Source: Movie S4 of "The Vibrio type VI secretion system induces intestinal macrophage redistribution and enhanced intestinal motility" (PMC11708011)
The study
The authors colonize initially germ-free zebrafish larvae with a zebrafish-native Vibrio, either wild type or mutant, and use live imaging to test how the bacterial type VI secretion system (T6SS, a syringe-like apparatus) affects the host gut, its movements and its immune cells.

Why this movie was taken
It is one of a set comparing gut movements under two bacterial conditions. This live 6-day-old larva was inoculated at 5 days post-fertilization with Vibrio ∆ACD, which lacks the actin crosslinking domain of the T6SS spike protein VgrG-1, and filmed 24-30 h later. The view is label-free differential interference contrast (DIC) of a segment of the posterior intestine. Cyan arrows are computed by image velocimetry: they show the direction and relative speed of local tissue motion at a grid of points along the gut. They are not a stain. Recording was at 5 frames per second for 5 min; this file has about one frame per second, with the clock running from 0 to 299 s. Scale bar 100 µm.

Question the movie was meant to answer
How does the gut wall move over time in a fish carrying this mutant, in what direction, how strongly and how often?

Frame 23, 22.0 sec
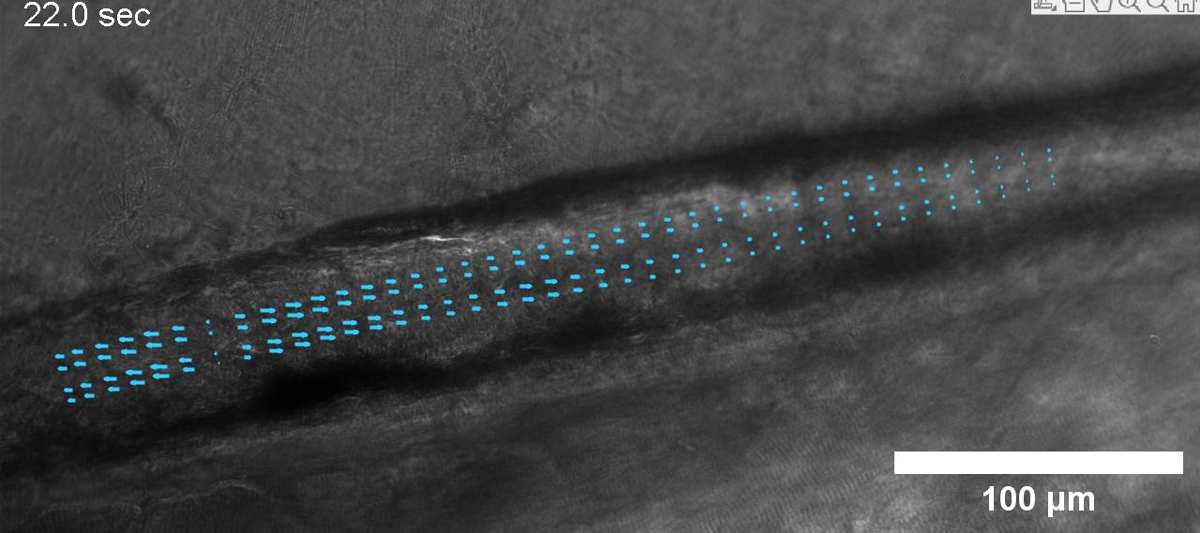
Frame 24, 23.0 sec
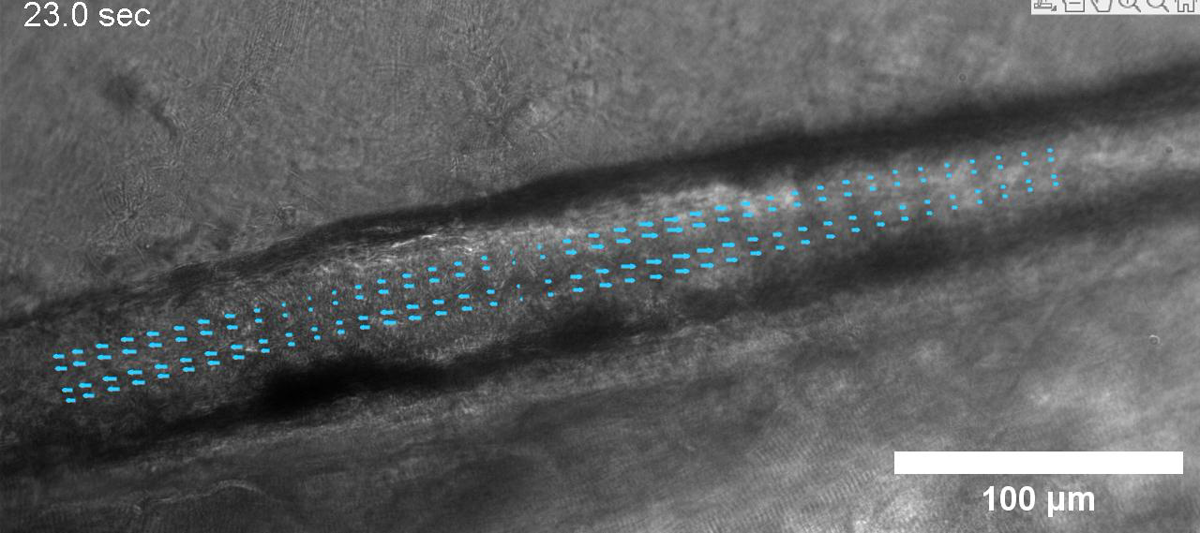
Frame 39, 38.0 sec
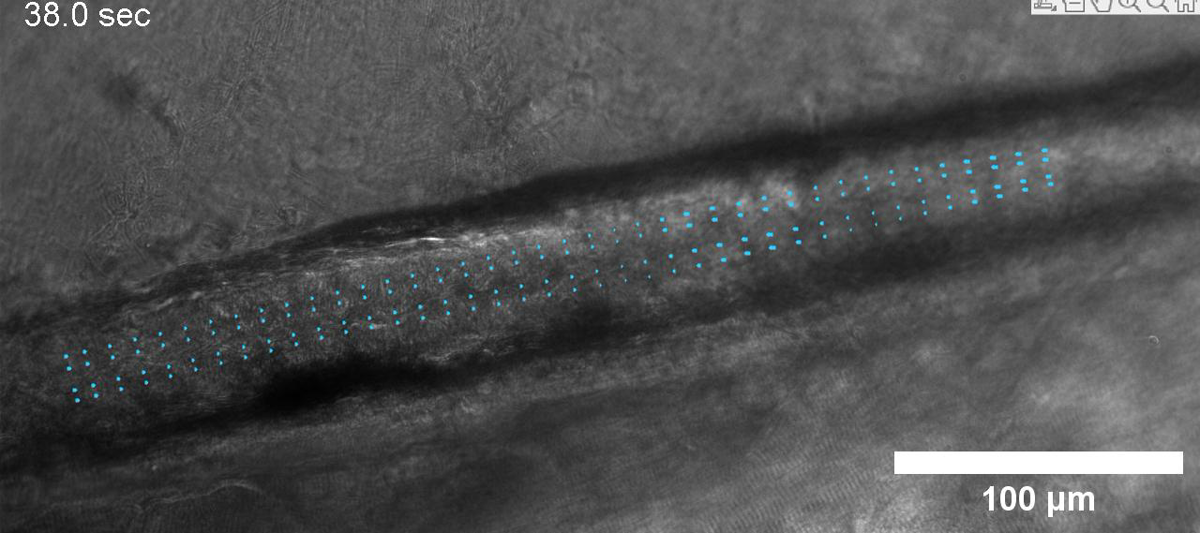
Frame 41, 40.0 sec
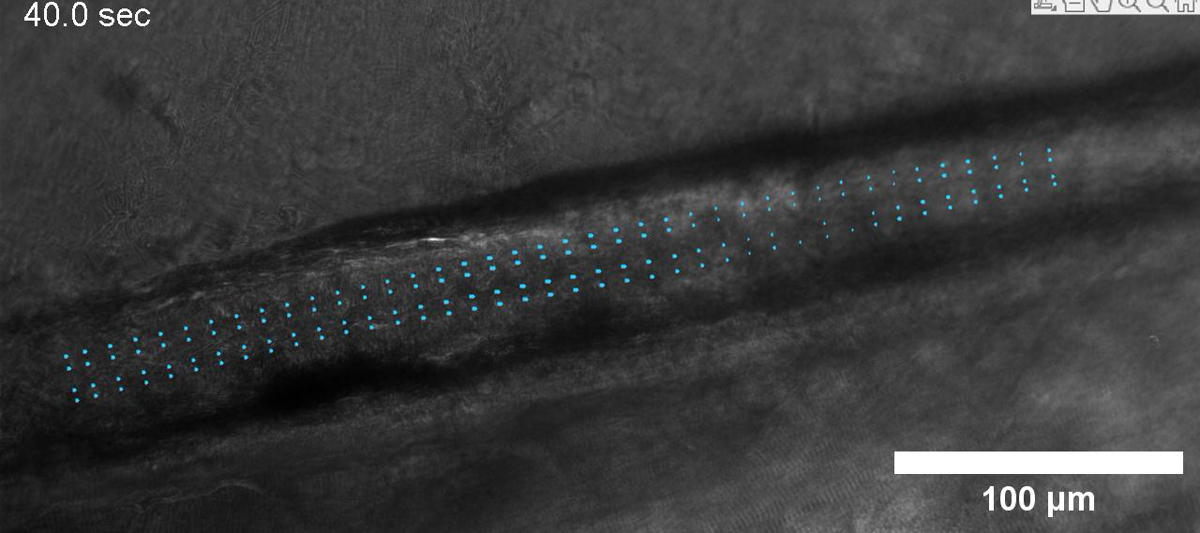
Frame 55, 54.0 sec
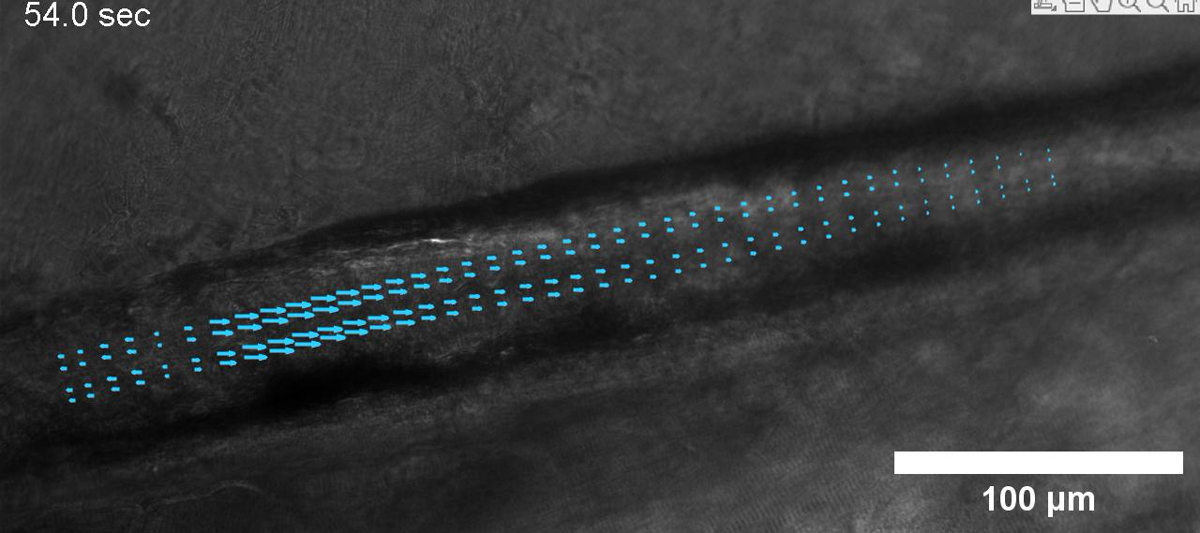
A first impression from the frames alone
The wave slows and its far-end reach fades while the beat interval holds. Measured in the notes: thickening takes about 7 s to travel 300 µm in the first two contractions and 10-11 s in the sixth to ninth. Far-end outward motion is strong at 25-26 s and 59 s but weak at 213 s and 273 s. Push intervals stay at 26-33 s with no matching lengthening. Inference: conduction or muscle recruitment along the tube changes separately from the timing source. Possible causes are weaker muscle coupling, loss of excitatory neural drive, fatigue, anaesthetic, cooling, or a shift in where the wave begins. A separation of clock and conduction would matter when scoring motility from one number.

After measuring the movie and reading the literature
Gut waves keep starting; far-end motion fades
In one five-minute film of a single fish larva, gut waves kept starting about every 30 seconds with steady strength in the near part, but over nine waves the tissue motion in the far quarter of the view shrank to about a quarter and tended to come later.

The gut of this larva sends a contraction toward the narrower end about every 30 s. The first reader proposed that the wave slows and its far reach fades while the beat holds. I measured nine complete waves in one fish, on the arrow-free recording (S3) and on the decoded arrows.

The fade is there. Forward travel beyond 300 µm falls from about 4 µm in wave one to about 1 µm in wave nine, and all seven later waves lie below the first two. Optical flow and the authors' arrows agree. The near part does not weaken. The largest drop is one step between waves two and three.

Thickening fades too, but only at the very end: width change at 350-400 µm about halves, while at 300-350 µm there is no clear trend. It stays above its quiet-time floor in nine of nine waves, narrowly in the eighth.

The slowing is less secure. Near transit is constant. Far arrival becomes later by template onset, by flow at 330-380 µm and by thickening half-rise, yet flow at 280-330 µm, width-peak times and waves three to nine taken alone show no slowing. Beats do not lengthen; they shorten by about 7%.

Brightness jumps in S4 are a display effect. Neighbouring muscle neither moves nor blurs. Blurring the first wave heavily leaves its measured travel unchanged, and a static haze would need about 60% weight. A shift to a less mobile focal layer remains possible.

The only independent fish, with wild-type bacteria, shows no far-end trend in peak velocity, but one summed measure does decline relative to the near end. So the pattern can be tied neither to the mutant nor to one strain, and the cause, whether neural drive, muscle, settling or anaesthetic, is untested. Rate dependence is not supported.

In what I opened, the paper gives one amplitude and one frequency per fish, with no map of distance or wave order. My earlier statement that such a score rises in this fish was wrong: integrated over the beat band it is flat, 20.7 to 20.8, while the far part falls from 12.1 to 7.9. That still gives the reader's point about single-number scoring modest substance, in one fish.

Propagation failing separately from initiation is known in rat colon, and wave distance is already scored apart from interval in zebrafish. This is a small instance of a known kind, worth a quick check in the authors' other recordings.

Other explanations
1. Chance drift or ordinary wave-to-wave variation over nine waves (about 28%). For: biggest drop is one step between waves 2 and 3; amplitude alternates in waves 4-9; wild-type has one partial wave at 269 s. Against: trend persists in waves 3-9 (rho -0.79) and across read-outs. The motion is real under this rival, but its direction means nothing.
2. Change of focal layer (about 12%). For: far contrast falls 12% and one skin patch 13%; it could lower texture change and motion together. Against: muscle sharpness steady (6.94-7.16); blurring wave 1 to 39-85% of its contrast leaves far travel 4.1-4.3 µm; a static veil would need roughly 60% weight. A genuine shift to a less mobile layer was not tested and cannot be tested in one plane.
3. Arrow or display scaling (about 1%): raw pixels show the fade; brightness jumps exist only in S4.
4. Rate dependence (about 2%): far amplitude against preceding interval rho 0.31, p 0.46; partial correlation given order -0.76, wrong sign.
5. Shift in origin, anaesthetic or cooling (about 2% together): not testable. Constant near transit and a slightly faster rhythm give no support (inference).
6. Stage drift or lumen distension: muscle moved at most 0.2 px; resting width changes under 1 µm without a consistent distal increase.

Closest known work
Nearest: PMC3618275 (passages opened), isolated rat colon. 'Interrupted' long-distance contractions vanish mid-colon for about 10 s, then resume; with atropine contractions still start but stop after 4.2 cm. Same: initiation separable from distal propagation. Differs: adult rat ex vivo, drugs, cm scale, no gradual fade across successive waves in the passages read.
PMC11611181 (passages opened), 7-dpf zebrafish, 5 fps for 300 s: distance, interval and velocity already scored separately; rectal end has its own mixed pattern. Differs: group summaries, no serial trend seen.
PMC8821699 (passages opened): regular caudal waves at 1.1-1.7/min, 3.2 µm/s at 8 dpf; no within-recording fade seen.
PMC6357389 (passages opened): nothing comparable. PMC11708011 (opened): same fish, no distal fade.
PMC3997013: listed, not opened, a lead only.
Left as new: a wave-by-wave far-end fade in one live larva with near amplitude and rhythm kept. Eight searches returned no title or abstract reporting it.

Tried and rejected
A whole-segment score rising from 14 to 20 µm/min was an artefact of comparing single spectral bins at different peaks: integrated over 1.2-2.6/min it is flat, 20.7 to 20.8, near 25.0 to 29.3, far 12.1 to 7.9; total rms velocity falls, 31.2 to 27.0. Withdrawn. Also withdrawn: preserved distal thickening, and a pause at 300 µm appearing only from wave 3. Peak-time lag from 280 to 340 µm is 0, 3, 5, 4, 5, 2, 2, 4, 5 s, so no steady growth. A 4 µm distal widening from integrated flow was not confirmed by direct registration. Frame matching of S4 to S3 by absolute grey level failed because of display brightness. Background phase correlation on skin was erratic. Weak-strong alternation in waves 4-9 is six waves, treated as chance. The first optical-flow run timed out and was redone. A dark object crossing at about 167-178 s inflates the width floor before wave 6; the fade begins earlier.

